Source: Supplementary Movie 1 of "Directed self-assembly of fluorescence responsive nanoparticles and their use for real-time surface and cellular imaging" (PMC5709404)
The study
The authors combine poloxamer-188 (P188, a tri-block co-polymer with water-loving ends and a hydrophobic middle block) with a hydrophobic near-infrared NIR-AZA dye (compound 1) in water to make nanoparticles called NP1-P188. The dye's emission can depend on its immediate surroundings. They test the particles with temperature, drug crystals, fibres, insulin fibrils and cells.

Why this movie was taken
It is the naproxen example in a set of three hydrophobic drugs. There are no cells. Naproxen crystals in water settled on a glass-bottomed chamber slide, excess water was removed, NP1-P188 solution (1.19 mM P188, 5 µM dye) was added, and imaging began immediately. Single panel: NIR dye fluorescence in white (excitation 640 nm, emission 705 nm), widefield, 60× oil objective, deconvolved. The crystal itself is not separately labelled. One frame every 5 s; printed clock 0 to 100 s. Whether 0 s is the exact moment of addition is not stated. Scale bar 10 µm.

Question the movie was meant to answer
Does the dye signal at or around a naproxen crystal change during the first 100 s with the nanoparticle solution, and if so where and how fast?

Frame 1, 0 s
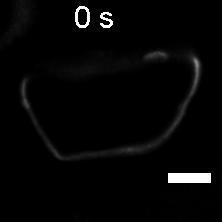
The system is a drug crystal meeting a suspension of dye-loaded polymer particles, with no cells involved. Naproxen is a poorly water-soluble drug, and its crystal faces probably offer the hydrophobic dye places to settle. In NP1-P188, the polymer's middle block probably holds the dye while its water-loving ends keep the particle dispersed. In related aza-BODIPY dyes loaded into the same polymer (sold as F-68), emission is very weak below a transition temperature, because water still reaches the dye (PMC7183047). Dye moving from such a particle to a drier crystal face could therefore brighten. The experiment asks whether this happens, where, and how fast.

At clock 0 s the crystal surface already carries dye signal: a thin, continuous line traces most of a faceted outline about 40 µm across. Contact therefore began before or at this frame, so this is not a dye-free baseline. The bathing solution contains 5 µM dye yet looks black, which fits weak emission from dye in the particles, although deconvolution and display scaling also suppress a diffuse background. The interior is dark, so there is no sign that dye has entered the lattice. The rim is uneven: one rounded corner is brightest, and the kinked end opposite is next. The short bright arc on the long edge belongs to a small second body attached there, which the transmitted-light movie of this crystal shows; it is probably a crystal fragment. The rest of that long side is faint and blurred, perhaps because the face slopes out of focus. Whether whole particles stick or dye alone transfers, and whether the rim reflects more dye or brighter dye, cannot be told yet.

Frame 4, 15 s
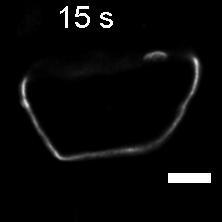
Dye emission is building up at the naproxen surface. The first 5 s are mixed: the kinked end brightens, but the rounded corner loses some total signal, the sloping face drops by more than half, and several stretches of rim become thinner. That pattern fits focus settling, so the change from 0 to 5 s is a poor measure of uptake. From 5 to 15 s every face rises in similar-sized steps, with little change in line width and no sign of a plateau. Separate faces brighten together rather than in a wave from one spot, which favours supply from the surrounding solution over spreading along the crystal.

The gain is uneven. The kinked end, the side below it and much of the opposite long face brighten about 2.4-fold between 5 and 15 s, and the rounded corner about 1.8-fold, so the kinked end, which started at roughly 60% of that corner, now matches or exceeds it. Local surface defects or better access to solution could explain this. The crystal keeps its outline, so any dissolution into the polymer solution is too small to see. Its interior and the bath stay essentially dark, consistent with emission confined to the interface. Probably dye is moving from particles to the crystal surface and switching on there, but accumulation of intact particles would also brighten the rim.

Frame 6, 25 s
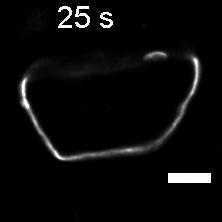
The naproxen surface is still gaining dye emission, so neither its binding sites nor the nearby dye supply appears exhausted. The rim brightens again at 20 s and at 25 s without obvious slowing. The kinked end gains most and now outshines most of the outline; its core is close to display white, so a later levelling there might not be real.

The long, blurred face also brightens, and its faint edge now joins the kinked end as a visible curve. This supports the earlier idea that it slopes out of focus: it is probably taking up dye too, with its light spread over depth, rather than being a face that excludes dye.

A rise over tens of seconds could be set by particles diffusing in from the solution or by slower dye release at contact; this movie cannot separate them. The outline is unchanged, and the interior and bath remain essentially dark, so the response is still confined to the interface.

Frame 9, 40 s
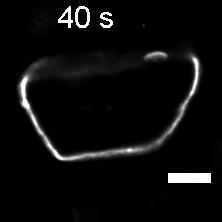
The naproxen surface goes on accumulating dye emission through 40 s, and no face shows a clear plateau. The rim brightens in small steps at each frame, so gain outpaces any photobleaching. The kinked end now reaches display white along its length, so its apparently thicker line is probably clipping rather than a growing dye layer, and its true rate can no longer be judged.

The sloping face is more informative because it is far from saturation. Its glow strengthens from 30 s, most clearly in the curve next to the kinked end, and fills a broad band with two faint margins. That supports a tilted surface taking up dye across its whole area. The band's inner margin does not advance into the crystal, so dye penetration remains unsupported.

A small bright spot on the opposite long face strengthens without moving, suggesting a fixed favourable site, perhaps a surface step or defect, rather than a particle drifting along the crystal.

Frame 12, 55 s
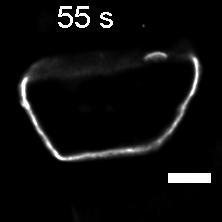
Dye uptake at the naproxen surface slows sharply. From 40 to 55 s the surface outside the kinked end gains only about 4%, after roughly doubling between 15 and 40 s. The kinked end itself has passed its maximum: its clipped line is widest at about 40 to 45 s and is a little narrower by 55 s. The unsaturated outer curve beside it, where the sloping face rounds its shoulder, has also begun to dim, so this is a real local fall that clipping cannot produce.

Elsewhere the sloping face still fills in slightly. On the opposite long face, stretches beside the fixed bright spot gain a little while the spot hardly changes, so it stands out less. This suggests that favourable sites fill early and ordinary surface partly catches up.

The slowing could mean that accessible sites are filling, that dye-loaded particles near the crystal are being depleted, or that photobleaching is offsetting new arrivals. With such small steps, a true plateau is not established. The outline is stable and the sloping band does not advance inward, so the response remains a surface one, with no sign of visible dissolution or dye penetration.

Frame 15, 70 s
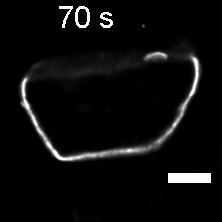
The naproxen surface now behaves differently at its two ends: the kinked end loses dye emission while the rest gains slowly. From 55 to 70 s the line at the kinked end narrows step by step and its total falls by more than a quarter, to about a third below its maximum. The unsaturated shoulder of the sloping face beside it dims by nearly half, so the loss is not an effect of clipping alone. Over the same time the remaining surface rises about 4%, and the far end of the long edge rises most, by about a third at its junction with the sloping face. Summed over the crystal, these changes nearly cancel.

Photobleaching alone should dim the rim more widely, unless new dye replaces the losses elsewhere. Dye or loosely held particles could be leaving the most heavily loaded region, or a slight tilt or focus change could favour one end over the other. The transmitted-light movie of the same crystal shows no clear tilt, shift or blur at this moment, so a focus cause is not supported, although a small change could escape that check.

Most of the surface therefore has no plateau, only a slow net gain. The interior shows no advancing signal.

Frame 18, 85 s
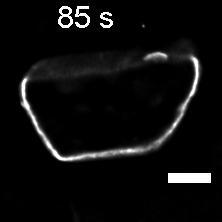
The naproxen surface gains dye emission again at every stretch, most strongly where it lies out of focus. From 70 to 85 s the surface outside the kinked end rises about 10%, faster than in the previous 30 s. The in-focus rim contributes only a few percent, whereas the sloping face and the far end of the long edge rise by roughly 20 to 30%. The inner margin of the sloping band does not move inward, so this is more signal on the same surface.

The kinked end recovers only in part: it regains about a quarter of what it lost, its core and kink strengthen modestly, and a small spot stands out on the adjoining shoulder. It stays well below its level at 40 to 45 s, so some of that loss lasts through this interval. Renewed uptake shared with the rest of the surface can explain the partial recovery. Photobleaching alone cannot, and a return of focus is possible but not needed.

Faint, fixed patches within the outline become clearer. They are probably dye on the crystal's broad upper or lower face, seen weakly because it is out of focus, or a deconvolution residue; no front advances from the rim, as penetration into the lattice would predict.

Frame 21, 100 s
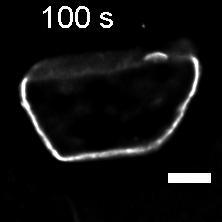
The naproxen surface is still gaining dye emission when the recording ends. From 85 to 100 s the in-focus rim brightens by about 5 to 10%, the sloping face by about 15 to 20%, and the far end of the long edge by about a quarter. About 70 to 75% of the total gain came by 40 s, a near standstill followed, and a slower second rise has run since about 65 s. The kinked end rises with the rest but remains below its earlier maximum. A second rise argues against simple filling of a fixed set of sites; fresh supply from the solution, or a slow focus change, could contribute.

The faint patches within the outline become clearly stronger without moving. The brightest lies on a mark on the crystal's broad face in the transmitted-light movie, and a smaller one lies on a dark dot near the opposite long face. They remain separated from much of the rim by dark areas, whereas dye penetrating from the sides should form a band continuous with it. Dye collecting on an out-of-focus broad face, partly at surface marks, is therefore the likelier source.

The crystal keeps its shape and the bath stays dark, so the visible response over 100 s appears confined to the surface. Transfer of dye to a brighter environment fits this best, but the movie cannot exclude adsorption of whole particles.

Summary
Naproxen is a poorly water-soluble drug, so its crystal faces probably offer a hydrophobic surface in water. In NP1-P188, the polymer keeps a hydrophobic dye dispersed, and the bath around the crystal stays nearly dark. Related dyes emit very weakly in particles of the same polymer below a transition temperature (PMC7183047). The crystal already has a thin emitting rim at 0 s, so uptake had begun by then. After a focus-like change in the first 5 s, emission rises along all faces together through about 40 s, which favours supply from the surrounding solution over spread from one site. Gain nearly stops between 40 and 65 s, then resumes more slowly to 100 s, so there is no final plateau. The kinked end behaves differently: it peaks at 40 to 45 s, loses about a third by 70 s and recovers only partly. The crystal's outline does not change, and no front moves inward. The likeliest mechanism is transfer of dye from particles to the crystal surface, where it emits more strongly, but intact particles may also stick. Filled sites, depleted local supply or bleaching could each explain the pause.

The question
Yes: dye emission at the naproxen surface increases within 100 s, more than fourfold overall. The 0 and 25 s frames show the strong early rise at the rim, 55 s shows the slowing, and 70 to 100 s shows the second, slower rise. The movie answers "where" well for the focal plane: at the interface, with weaker signal on a sloping face that lies outside the in-focus outline. It answers "how fast" partly: about 70 to 75% of the gain comes by 40 s, but there is no dye-free baseline, the moment of addition is unknown, and clipping hides some late gains. The companion movie of the same crystal runs to 200 s and keeps brightening until about 165 s before fading, so 100 s is not an endpoint. The movie does not answer whether dye alone transfers or whether each dye molecule becomes brighter. Overall, a partial answer, with the change itself clear.

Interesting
1. The kinked end overtakes the initially brightest corner by 15 s, then alone loses signal between 50 and 70 s. Surface steps, face chemistry or solution access may favour uptake there, and loosely held dye or particles may then leave. A focus or tilt change is possible, but transmitted light shows no clear sign of one. The difference is clear; its cause is uncertain. Test: image many crystals unsaturated in three dimensions, index the faces, and map roughness by atomic force microscopy.

2. Faint fixed patches within the outline strengthen up to 100 s, and the brightest coincides with a mark on the broad face in transmitted light. Dye on that out-of-focus face, partly at defects, is likely; slow entry through cracks is less likely. Confidence is moderate, because deconvolution can leave residue. Test: confocal stacks over longer times, compared with raw images.

3. A tiny spot in the bath becomes detectable from about 15 s, brightens until about 85 s and stays in place. Transmitted light shows a small dot there at 0 s, so an object already present gained signal. It may be a naproxen fragment on the glass; another particle is possible. Confidence is low on its identity. Test: add NP1-P188 to drug-free glass, and identify spots by Raman imaging.

